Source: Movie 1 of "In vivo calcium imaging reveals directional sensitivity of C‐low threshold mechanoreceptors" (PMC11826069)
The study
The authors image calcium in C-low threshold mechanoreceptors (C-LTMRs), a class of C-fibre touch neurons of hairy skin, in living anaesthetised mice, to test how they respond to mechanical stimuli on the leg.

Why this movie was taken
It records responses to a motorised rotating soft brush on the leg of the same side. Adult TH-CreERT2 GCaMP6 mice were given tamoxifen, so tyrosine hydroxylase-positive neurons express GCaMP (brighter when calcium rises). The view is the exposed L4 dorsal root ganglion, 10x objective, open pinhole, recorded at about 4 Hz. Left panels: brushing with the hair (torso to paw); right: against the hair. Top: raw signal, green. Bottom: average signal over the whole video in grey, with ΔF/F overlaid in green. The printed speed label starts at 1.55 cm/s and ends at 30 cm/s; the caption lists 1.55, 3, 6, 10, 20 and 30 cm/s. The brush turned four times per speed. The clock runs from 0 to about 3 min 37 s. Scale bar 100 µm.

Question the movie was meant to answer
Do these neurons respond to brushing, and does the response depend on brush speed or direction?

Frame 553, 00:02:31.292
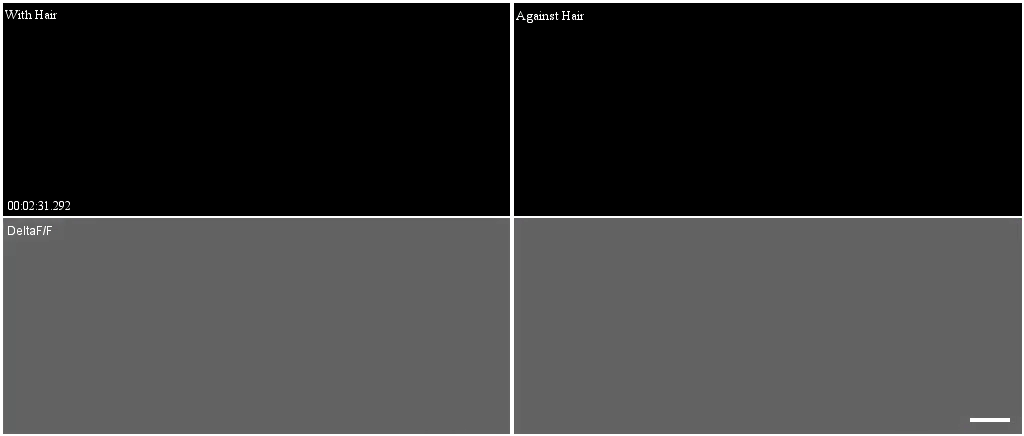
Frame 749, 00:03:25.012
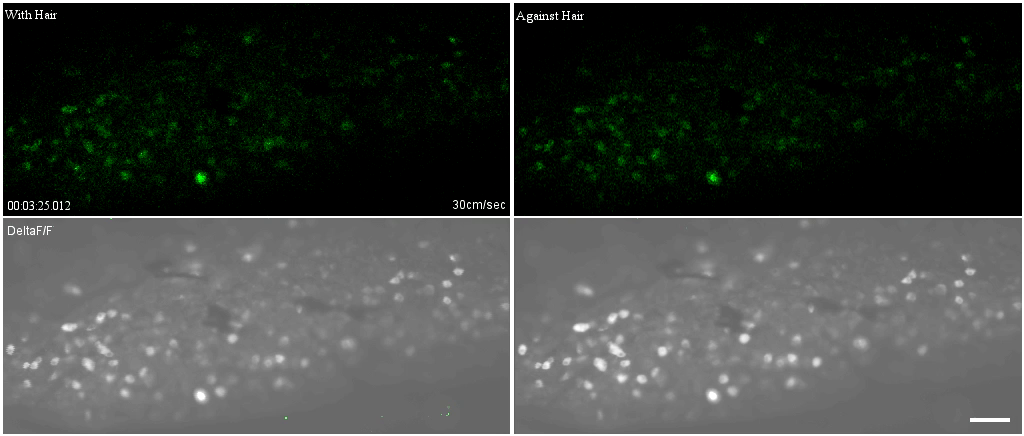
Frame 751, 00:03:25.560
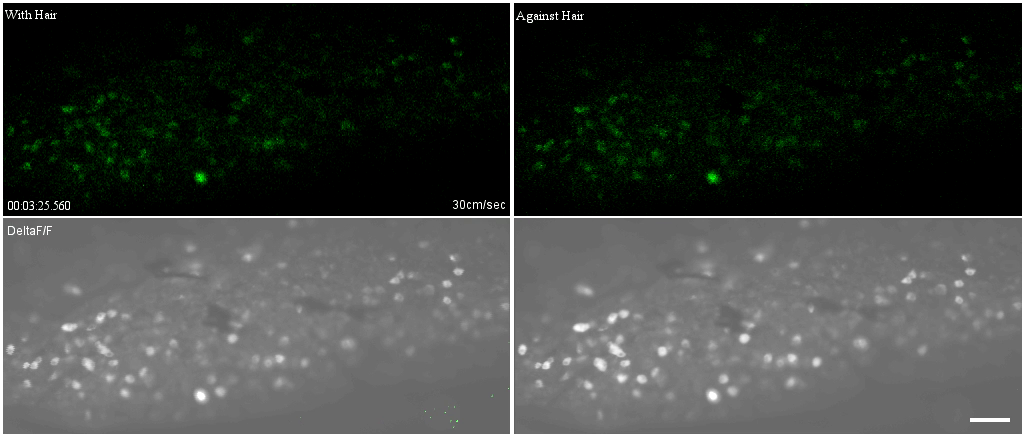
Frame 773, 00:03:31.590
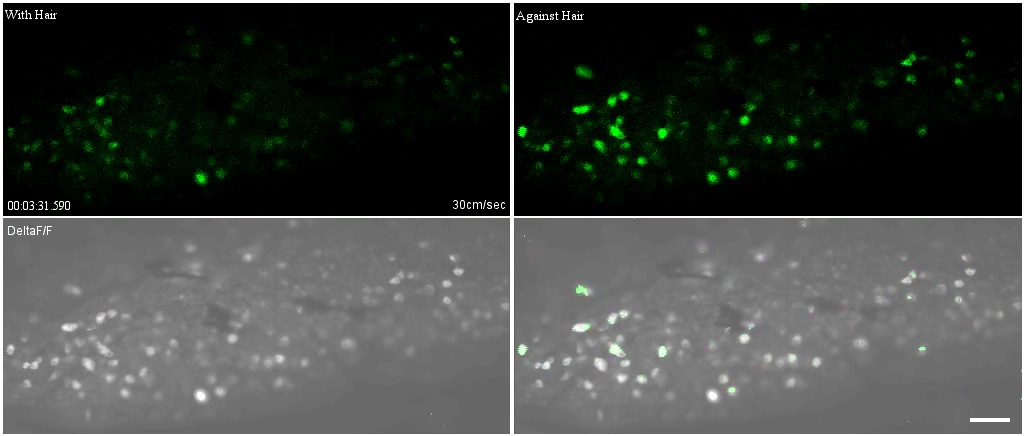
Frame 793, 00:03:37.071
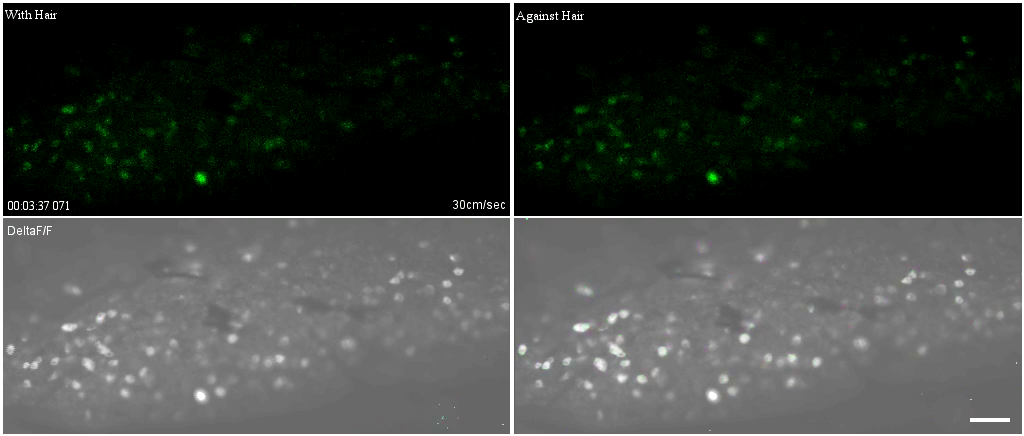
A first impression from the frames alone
Repeated-turn decline is steepest at 10 cm/s, yet responses are sustained or still growing at 20 and 30 cm/s. Seen: against the hair, four responses about 2.2 s apart at 10 cm/s shrink to roughly a third. At 20 cm/s, with turns about 1.1 s apart, the signal holds a bright plateau. At 30 cm/s it climbs over roughly 4 s, with a dip before its final rise. The kymograph shows the same thin, fading stripes at 10 cm/s and then broad, bright bands. Inference: if fatigue depended only on turn interval, 20 and 30 cm/s should decline more. Either summed calcium hides fatigue, faster opposed deflection evokes larger bursts, or brush contact was poor in the 10 cm/s block. The non-monotonic pattern makes fatigue alone an incomplete account.

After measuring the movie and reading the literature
Touch-neuron fatigue does not follow brushing rate
In one mouse brushed against the hair, 52 of 56 gentle-touch neurons kept more of their response over four turns at 20 cm/s than at 10 cm/s despite half the time between turns; overlapping calcium signals do not fully account for this, but stimulus order or brush contact were not recorded and could.

What is missing comes first. This is one mouse and one run per speed; block order, brush force and spikes are not available, and the only other movie has no brushing. Cause is therefore untested.

C-LTMRs tire when stroked repeatedly. If only the rest between strokes mattered, shorter gaps should tire them more. Against the hair at 10 cm/s, four turns 2.2 s apart fell to 0.35 of the first peak; at 6 cm/s to 0.74. At 20 cm/s, with 1.1 s gaps, the signal held a rippled plateau. Of 56 cells responding on the first turn at both speeds, 52 retained more at 20 than at 10 (24 of 27 unclipped). The 30 cm/s climb and dip are visible, but equal simulated turns look alike at this sampling, so I make no claim there.

Calcium decays in about 1 s, so transients at 20 cm/s fuse, which explains the plateau's shape. Does it explain everything? Imposing the 10 cm/s decline at 1.1 s spacing and analysing it identically never gave the observed retention with a linear or mildly supralinear indicator (0 of 162 each) and rarely with a strong one (5 of 162); none doubled the integral as observed (0 of 162). So summation alone is unlikely. Yet a supralinear indicator makes even declining turns look equal, so some fatigue at 20 cm/s is likely; only 'less than at 10' stands.

Faster deflection did not evoke larger first-turn responses (43 of 82 cells); the difference arises later. With the hair, just 21 of 41 cells retained more at 20 and the integral fell, although the small population ratio rose, so direction dependence is suggestive.

My preferred account (about 55%) is an unusual 10 cm/s run, through recent brushing or weakening contact, beside a modest real drive at 20. Weak spatial clustering at 10 favours contact; correlation with retention at 6 (rho 0.40) favours cell fatigue. They cannot be separated.

The paper already reports a small 20 cm/s peak against the hair, in maximum, area and responders over ten mice, and its traces show the 10 cm/s decline. It quantified run-down only at 1.55 cm/s and did not assess faster speeds. Human recordings space strokes 30 s apart to avoid fatigue, and one paper says it is unknown whether these fibres fatigue more to their optimal stimulus. My searches found no report of fatigue by speed and direction. It remains an unreplicated lead.

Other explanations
Summation alone: about 10%. For: decay v turn interval. Against: forward test above; it is not impossible for a strongly supralinear indicator (5 of 162 for the ratio), but 0 of 162 reach the integral.
True speed x direction escape from fatigue: about 15%. For: 52 of 56 cells against hair, 21 of 41 with hair; 10-mouse peak at 20. Against: first-turn increment is not larger at 20 (43 of 82 cells), so 'larger bursts per faster deflection' fails on the first turn; means fall back at 30; with-hair population ratio also rises.
Progressive loss of contact at 10, and order/longer rest before 20: the two components of the preferred account, not separable; the rho 0.40 with the 6 cm/s block speaks somewhat for cell fatigue/history over contact.
Poor contact throughout the 10 block: about 3%; the first turn equals those at 6 and 20.
Clipping hides decline at 20: about 3%; unclipped cells 24 of 27.
Remaining (about 14%): bristle splay or vibration at 19.2 V, wrong turn count, other stimulus differences; untested.

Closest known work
Nearest: PMC11826069 (source, opened). Same: 20 cm/s against-hair peak in max, area and responders over 10 mice, and run-down at 1.55 cm/s. Left as new: the per-turn comparison at 10 v 20 cm/s and the evidence that summation alone falls short, in one animal.
PMC4236195 (passages): cites C-LTMR/CT fatigue, longer lasting in animals, and says whether CTs fatigue more to their optimal stimulus is unknown; human pleasantness data.
PMC9190740 (passages): human CTs, rotary brush 0.1-30 cm/s, random order, 30 s intervals to avoid fatigue.
PMC9586547 (passages): mouse C-LTMR velocity response; no repeated-turn fatigue by speed in passages read.
PMC12369303 (passages): human CTs respond to hair deflection; cites the source for direction.
PMC11017743 (passages): GCaMP6 saturates at low rates in DRG neurons, a caution for any increment. PMC8060029 (passages): peak about linear for 1-5 spikes, but in cortical cells.

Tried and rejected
Drift, repeated frames, panel misalignment: none. Clipping, decay constant, indicator power: gap narrows, sign holds. Forward null and positive control run. A flat series under a supralinear indicator reads as growth (median 1.82-3.87), so equal apparent increments at 20 could hide a mild true decline like that at 6 cm/s; 'no fatigue at 20' is therefore rejected, only 'less than at 10' is kept. 30 cm/s per-turn claims dropped (aliasing). 'No comparable with-hair pattern' narrowed, since the population ratio rises there too. Missing frames could not be obtained. Measurement detects the published run-down at 1.55 cm/s (0.92 against, 0.61 with hair). A brief brightening at the start of each block, in both panels, is unexplained and kept out of most baselines.

